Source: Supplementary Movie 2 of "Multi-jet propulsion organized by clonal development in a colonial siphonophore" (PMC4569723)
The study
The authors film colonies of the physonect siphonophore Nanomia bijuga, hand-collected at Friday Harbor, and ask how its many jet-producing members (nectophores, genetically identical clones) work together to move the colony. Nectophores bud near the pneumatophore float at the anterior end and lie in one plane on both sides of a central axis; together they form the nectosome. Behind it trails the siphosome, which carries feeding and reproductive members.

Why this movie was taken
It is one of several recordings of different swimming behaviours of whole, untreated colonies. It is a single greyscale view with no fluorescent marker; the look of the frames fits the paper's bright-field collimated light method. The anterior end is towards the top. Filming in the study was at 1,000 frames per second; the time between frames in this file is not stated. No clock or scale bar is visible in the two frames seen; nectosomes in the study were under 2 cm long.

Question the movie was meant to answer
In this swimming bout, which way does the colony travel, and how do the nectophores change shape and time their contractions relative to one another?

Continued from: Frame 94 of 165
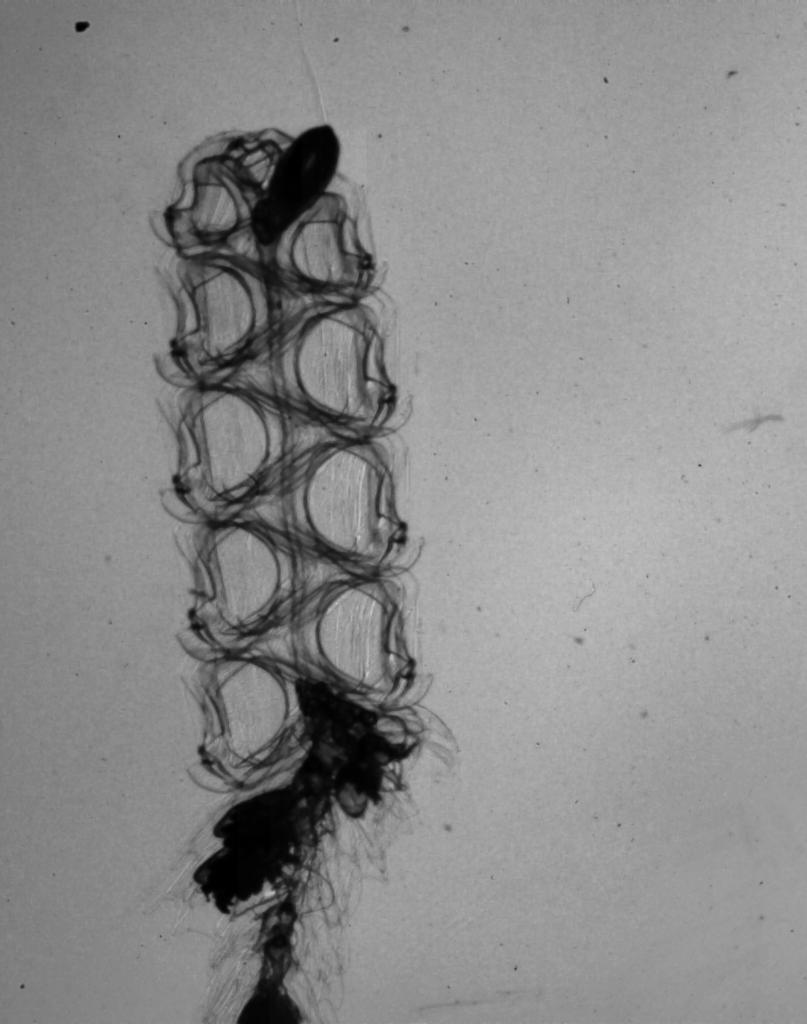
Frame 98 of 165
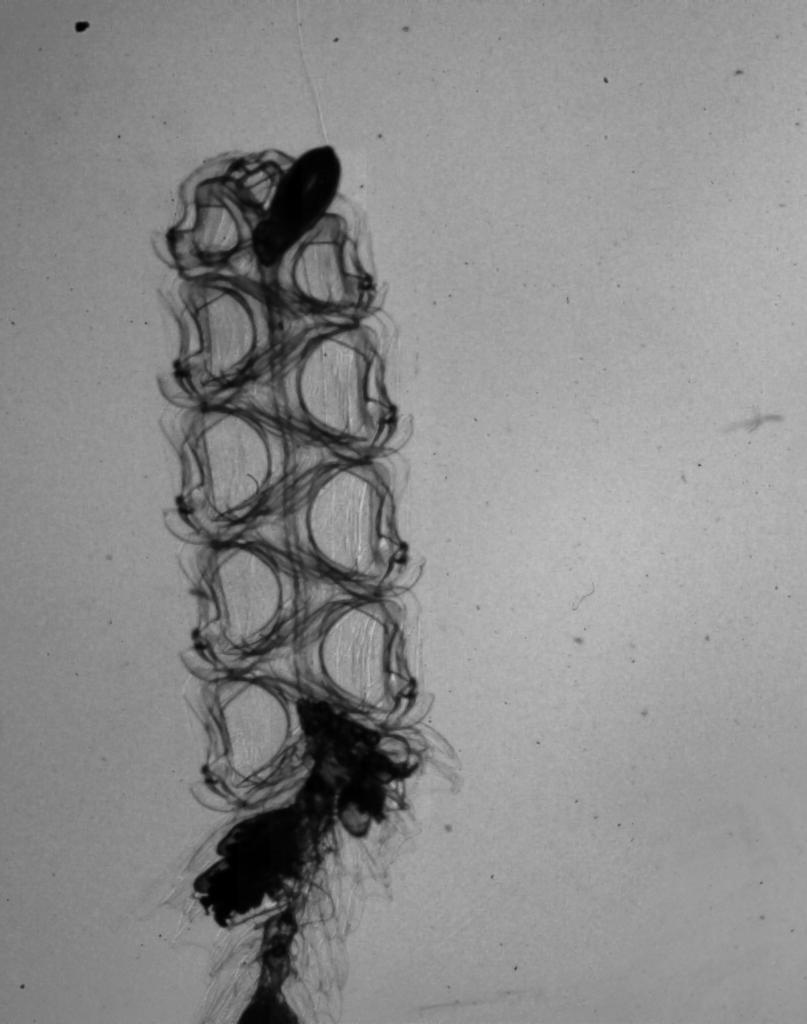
The nectophores are still in the same sustained reverse pulse. The nectosome backs up by about a seventh of a bell length in slightly fewer frames than last time, so it is still gaining a few percent in speed and thrust still slightly exceeds drag. The velar flaps keep their forward curl along both rows, which suggests that the velar muscles are still holding the jets turned forward.

Opposite openings draw together by another 1 to 1.5 percent, much the same rate as before. The swimming muscle is therefore still shortening slowly and squeezing out a little more water, rather than just holding the bells tense. No bell has begun to refill, and none visibly leads or lags.

In the siphosome, the front cluster moves with the nectosome, while the merged side clusters move somewhat less. The rearmost cluster slips back only slightly, so the stem ahead of it is still being compressed and continues to cushion the push.

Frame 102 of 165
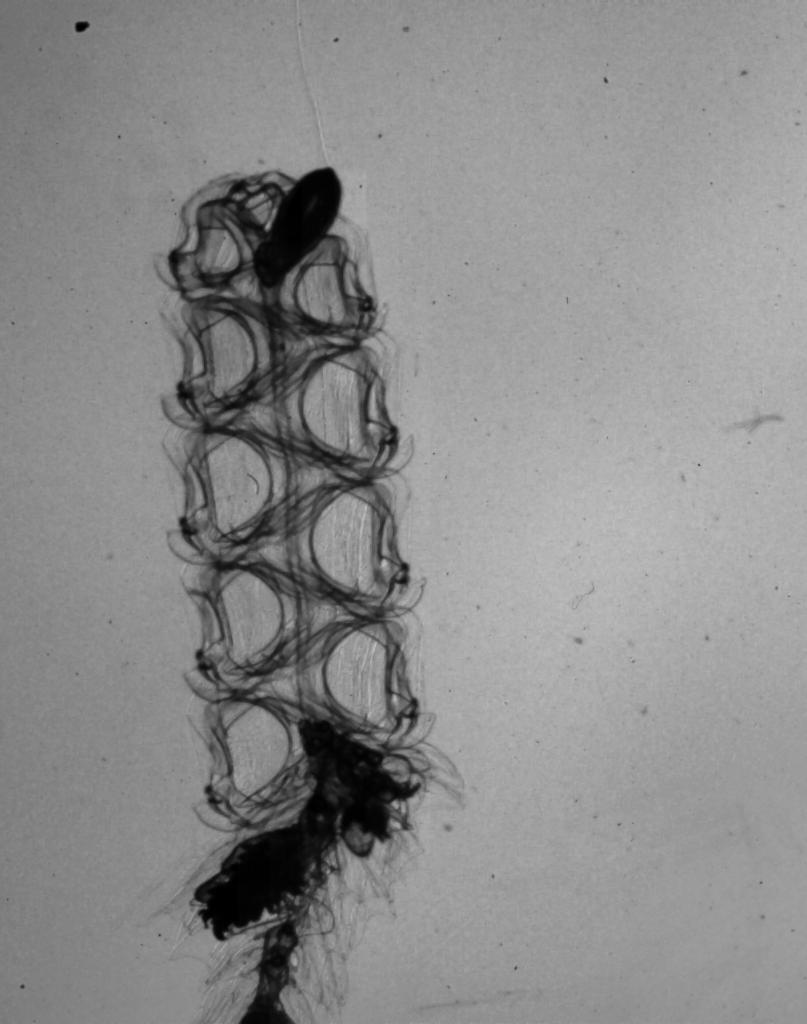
The nectophores are still holding the same reverse pulse with no sign of its end. The colony backs up by about another seventh of a bell length in the same number of frames as last time, still a few percent faster, so thrust slightly exceeds drag. The velar flaps keep their forward curl along both rows, and no bell refills or falls out of step. Opposite openings draw together by another 1 to 2 percent in every pair, so the swimming muscle is still shortening slowly rather than only holding tension. Coasting is ruled out while the colony still gains speed.

The siphosome still takes up the push in a graded way. Its front members travel almost as far as the nectosome, the large side cluster moves roughly half to two-thirds as far, and the stem behind slips back less. The stem is thus still being compressed rather than pushed as a rigid rod.

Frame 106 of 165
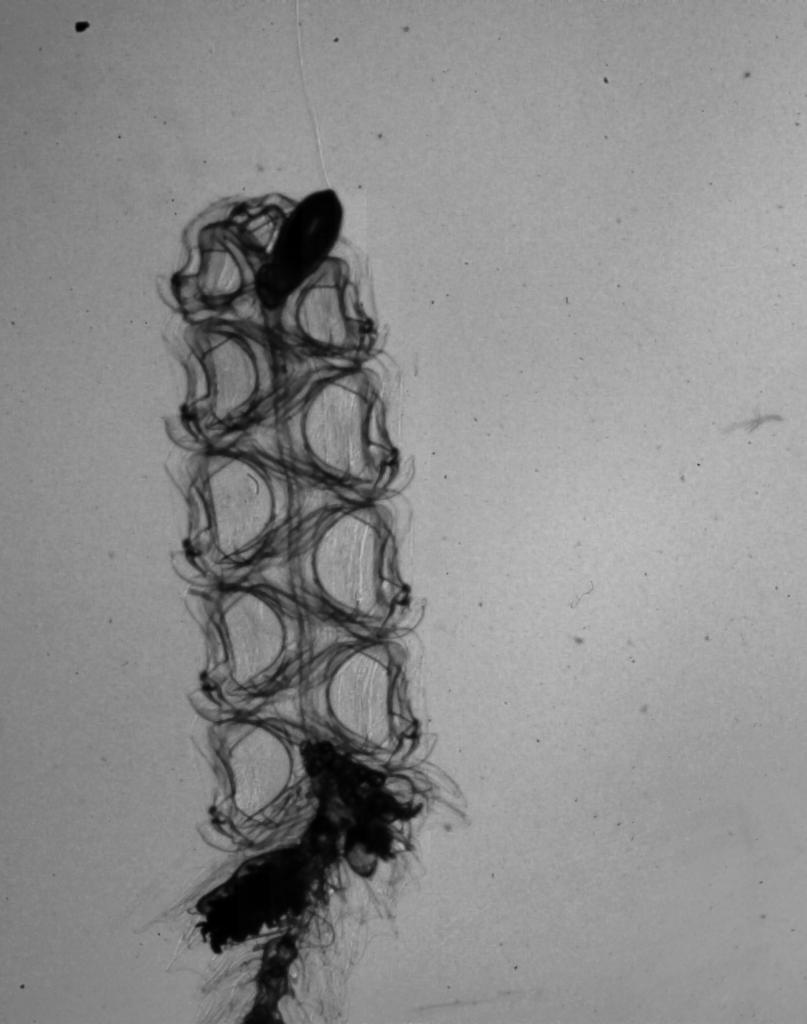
The nectophores carry on with the same reverse pulse. The nectosome backs up by about another seventh of a bell length in four frames, only slightly faster than in the last interval, so thrust now exceeds drag by little. The velar flaps stay curled forward along both rows, probably because cavity pressure and velar muscle tension still hold the nozzle in shape.

The distance between the openings of opposite bells shrinks by another 1 to 2 percent at the same steady rate, so the swimming muscle keeps shortening slowly. No bell refills or falls out of step, so any shared relaxation has yet to begin.

In the siphosome, the front cluster moves with the nectosome while the large side cluster and the stem behind it lag well behind. The members therefore keep packing together, and the siphosome is still a yielding load rather than a rigid one.

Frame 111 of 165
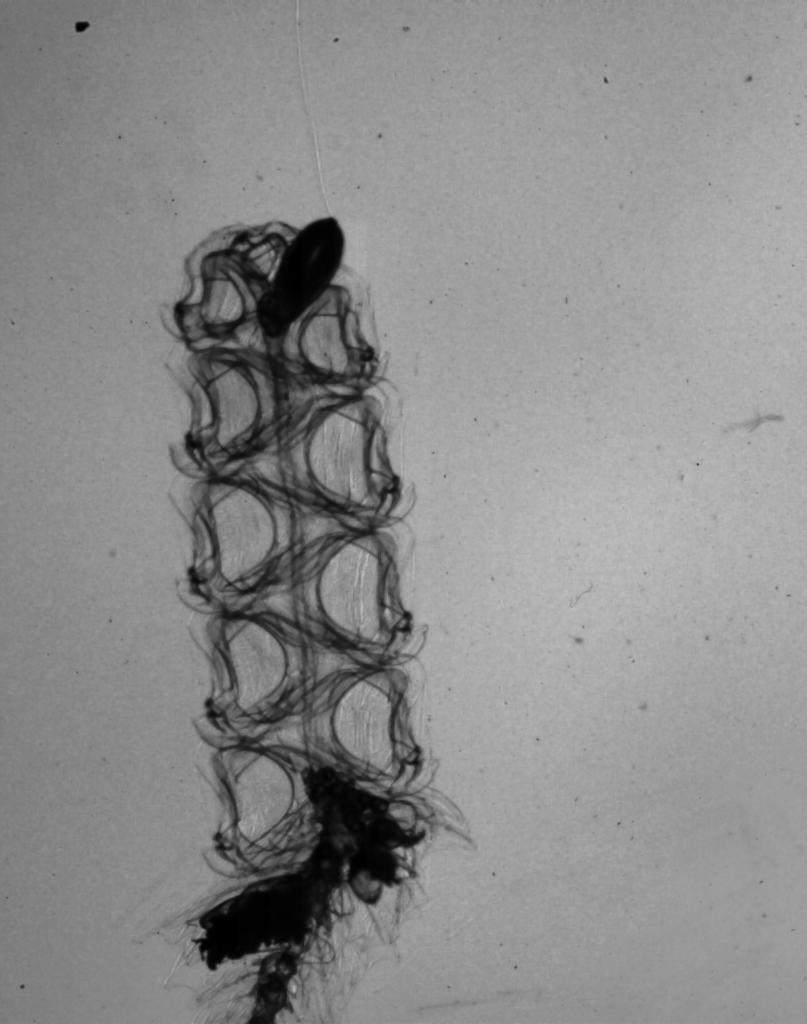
The nectophores are still in the same sustained reverse pulse. The nectosome backs up by nearly a fifth of a bell length in five frames, barely faster than before, so thrust now almost equals drag. The velar flaps remain curled forward in both rows, and no bell refills or falls out of step. Opposite openings draw together by another 1.5 to 2 percent, so the swimming muscle keeps shortening slowly. Beside one row, a particle that had hung almost still in the water starts to move forward and outward as an opening draws level with it, direct evidence that this bell is still jetting forward.

In the siphosome, the large side cluster swings outward, more nearly across the stem. Its attached base travels back almost with the nectosome, while its free end moves only about three-fifths as far. Drag and inertia on these feeding members probably hold the free end back, as expected if they are being carried passively.

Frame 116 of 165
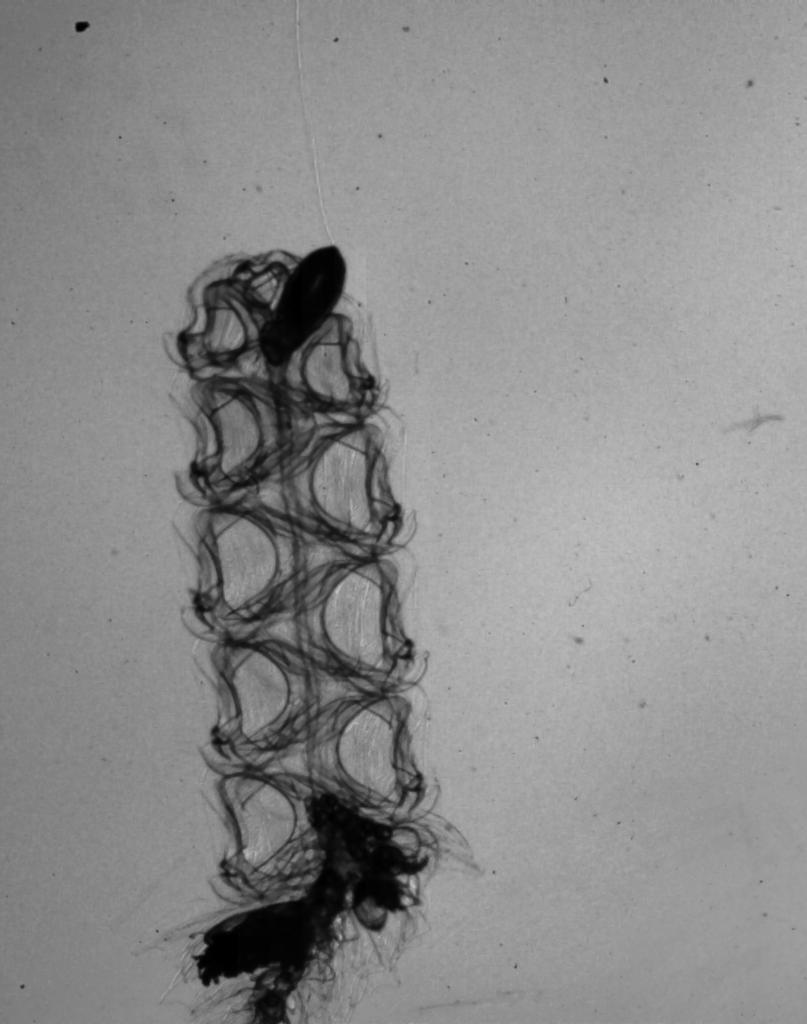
The nectophores keep the same reverse pulse going. The nectosome backs up by nearly a fifth of a bell length in five frames, and its gain in speed has almost stopped, so thrust now roughly balances drag. Opposite openings draw together by roughly another 2 percent while the velar flaps stay curled forward, so the swimming muscle keeps shortening slowly. No bell refills or lags. The particle beside one row is swept forward and outward at about twice the colony's speed, then slows as it leaves the opening, which shows that a forward jet is still running there.

The float leaves a fine line in the water ahead of it, which lengthens at the float's tip while its far part hardly moves. It is probably a mucus strand or a streak of water with a different refractive index, so it may record the colony's path.

In the siphosome, the base of the large side cluster keeps pace with the nectosome, and its free end covers about two-thirds of that distance, much as before. These members are still a yielding, lagging load.

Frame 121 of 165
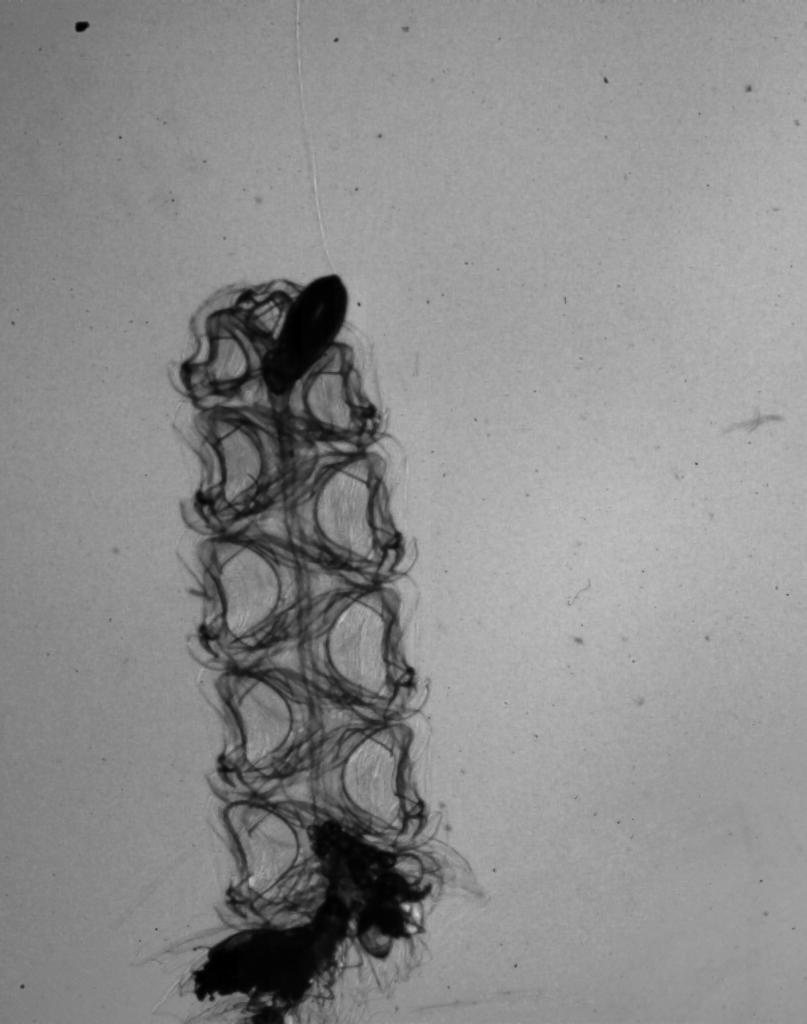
The nectophores are still in the same sustained reverse pulse, with no sign of relaxation. The nectosome backs up by about a fifth of a bell length in five frames, nearly as in the last two intervals, so thrust roughly replaces what drag removes. The velar flaps stay curled forward in both rows, and opposite openings draw together by another 2 to 2.5 percent, as the swimming muscle keeps shortening and the velar muscle probably keeps the jets turned. No bell refills or falls out of step. The particle beside one row still travels forward, now at about the colony's own speed, as it drifts clear of the jet that launched it.

The float keeps drawing out the fine line ahead of it while the far part stays in place, so the line does seem to record the path of retreat.

In the siphosome, the free end of the large side cluster moves only about three-fifths as far as the nectosome. Some slack remains, and these members still lag as a passive load.

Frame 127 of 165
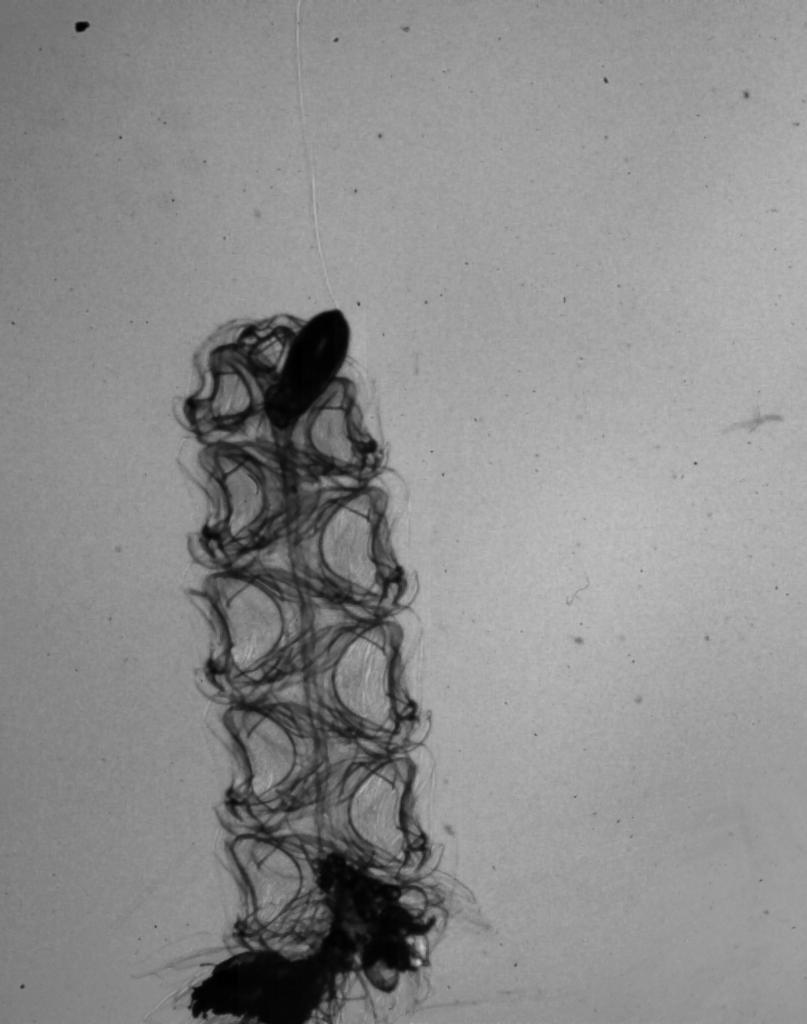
The nectophores are still in the same reverse pulse. The nectosome backs up by roughly a quarter of a bell length in six frames, at the same even pace as before, so thrust still replaces what drag removes. Opposite openings draw together by another 2 to 3 percent and no cavity widens, so the swimming muscle is still shortening slowly. The velar flaps stay curled forward in both rows. The particle beside one row speeds up again, forward and outward, as it crosses the forward-outward line from the next bell's opening. Like the first particle, it has probably passed from one bell's jet into another's, so neighbouring bells in this row are still jetting forward together.

In the siphosome, the front cluster keeps pace with the nectosome, while the free end of the large side cluster moves only about half as far and the cluster swings further across the stem. That repeats the last interval, so drag and inertia still hold these members back and the load remains yielding.

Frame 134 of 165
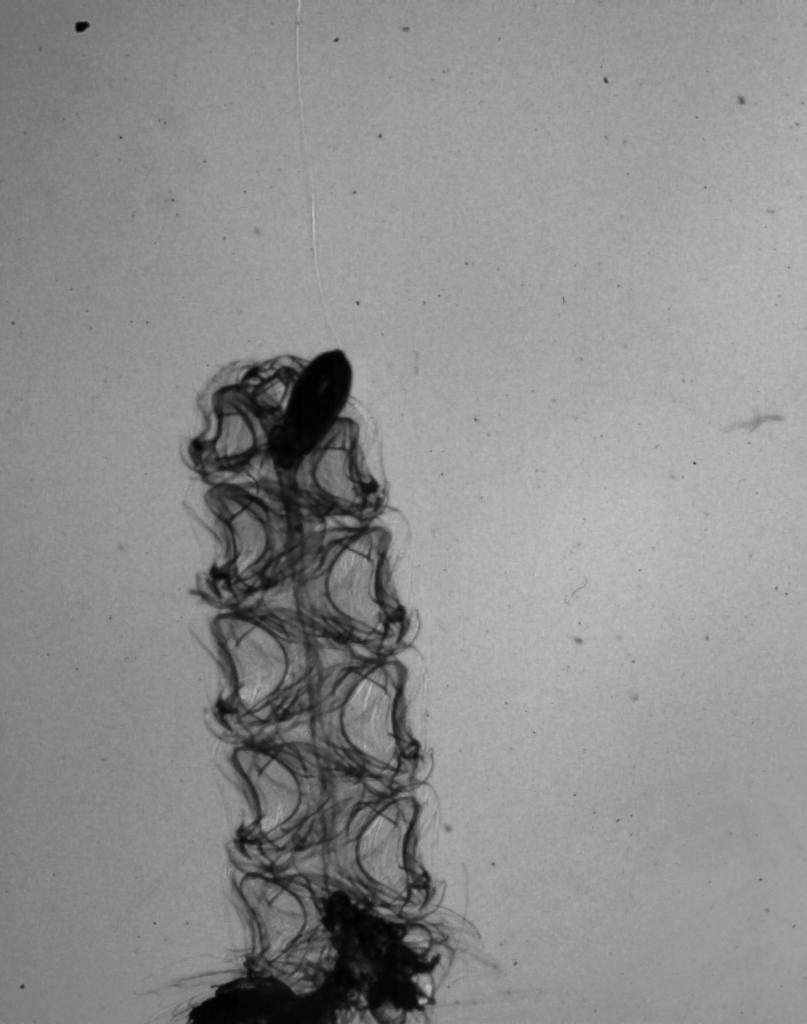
The nectophores are still in the same reverse pulse. The nectosome backs up by just under a third of a bell length in seven frames, the same pace as before, so thrust still replaces what drag removes. Opposite openings draw together by about 3 to 4 percent, with both rows moving in toward the stem, so the swimming muscle is still shortening, slightly faster per frame than in recent intervals. The velar flaps stay curled forward, and no bell refills or falls out of step. The particle beside one row is carried forward faster than the colony retreats before it slows again, so the second jet that caught it was still strong.

Fine oblique lines now show near the front of the narrowing cavities in both rows. They could be folds in the muscular lining or canals in the bell wall seen at a new angle, and these frames cannot tell which.

In the siphosome, the front cluster keeps pace with the nectosome, but the large side cluster moves only about two-thirds as far. The rearmost bell beside it therefore closes in on it, as expected if these members are a passive, lagging load.

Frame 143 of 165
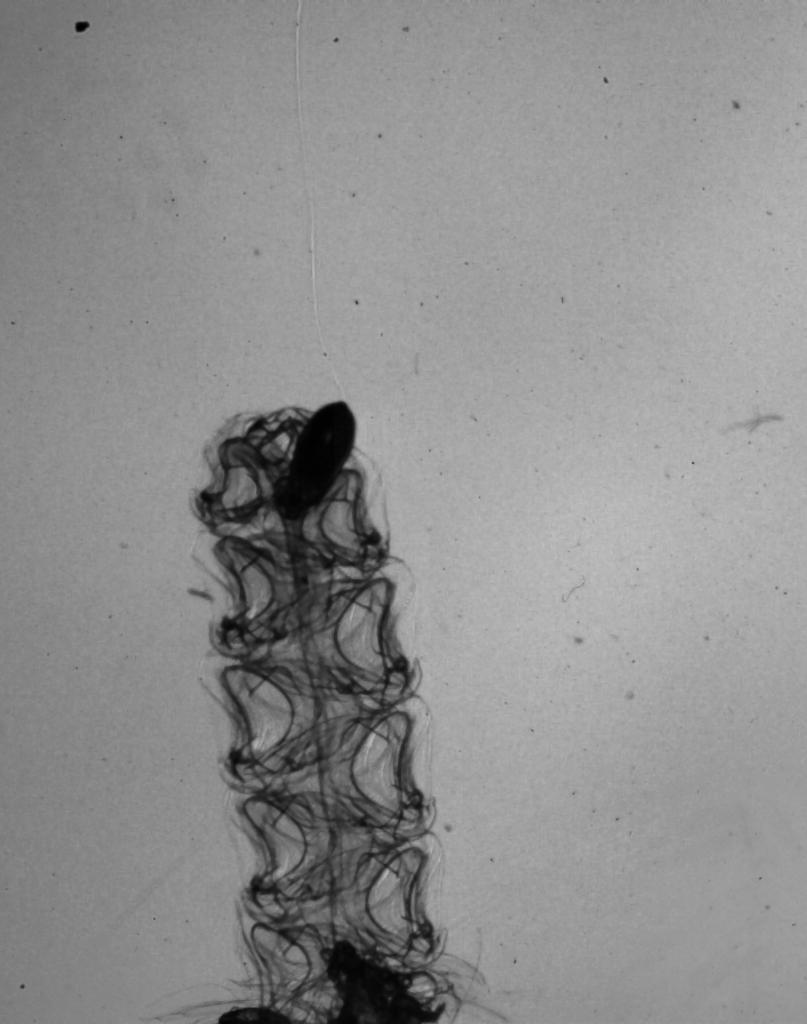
The nectophores are still in the same reverse pulse, now with their cavities visibly smaller than at its start. The nectosome backs up by just over a third of a bell length in nine frames, at a nearly unchanged pace, so thrust still roughly replaces what drag removes. Opposite openings draw together by roughly another 4 to 6 percent, the fastest narrowing per frame since the pulse began to settle, so the swimming muscle is still shortening and the bells still have water to expel. No bell widens or falls out of step.

The velum begins to change. The flaps are still curled forward, but they shorten and draw closer to their openings in both rows. The shrinking margin may be gathering the velum, or the outflow that holds the flaps out may be weakening. The particle beside one row still moves forward, but more slowly.

In the siphosome, the front cluster keeps pace with the nectosome, while the visible part of the large side cluster moves only about three-fifths as far, still lagging as a yielding load.

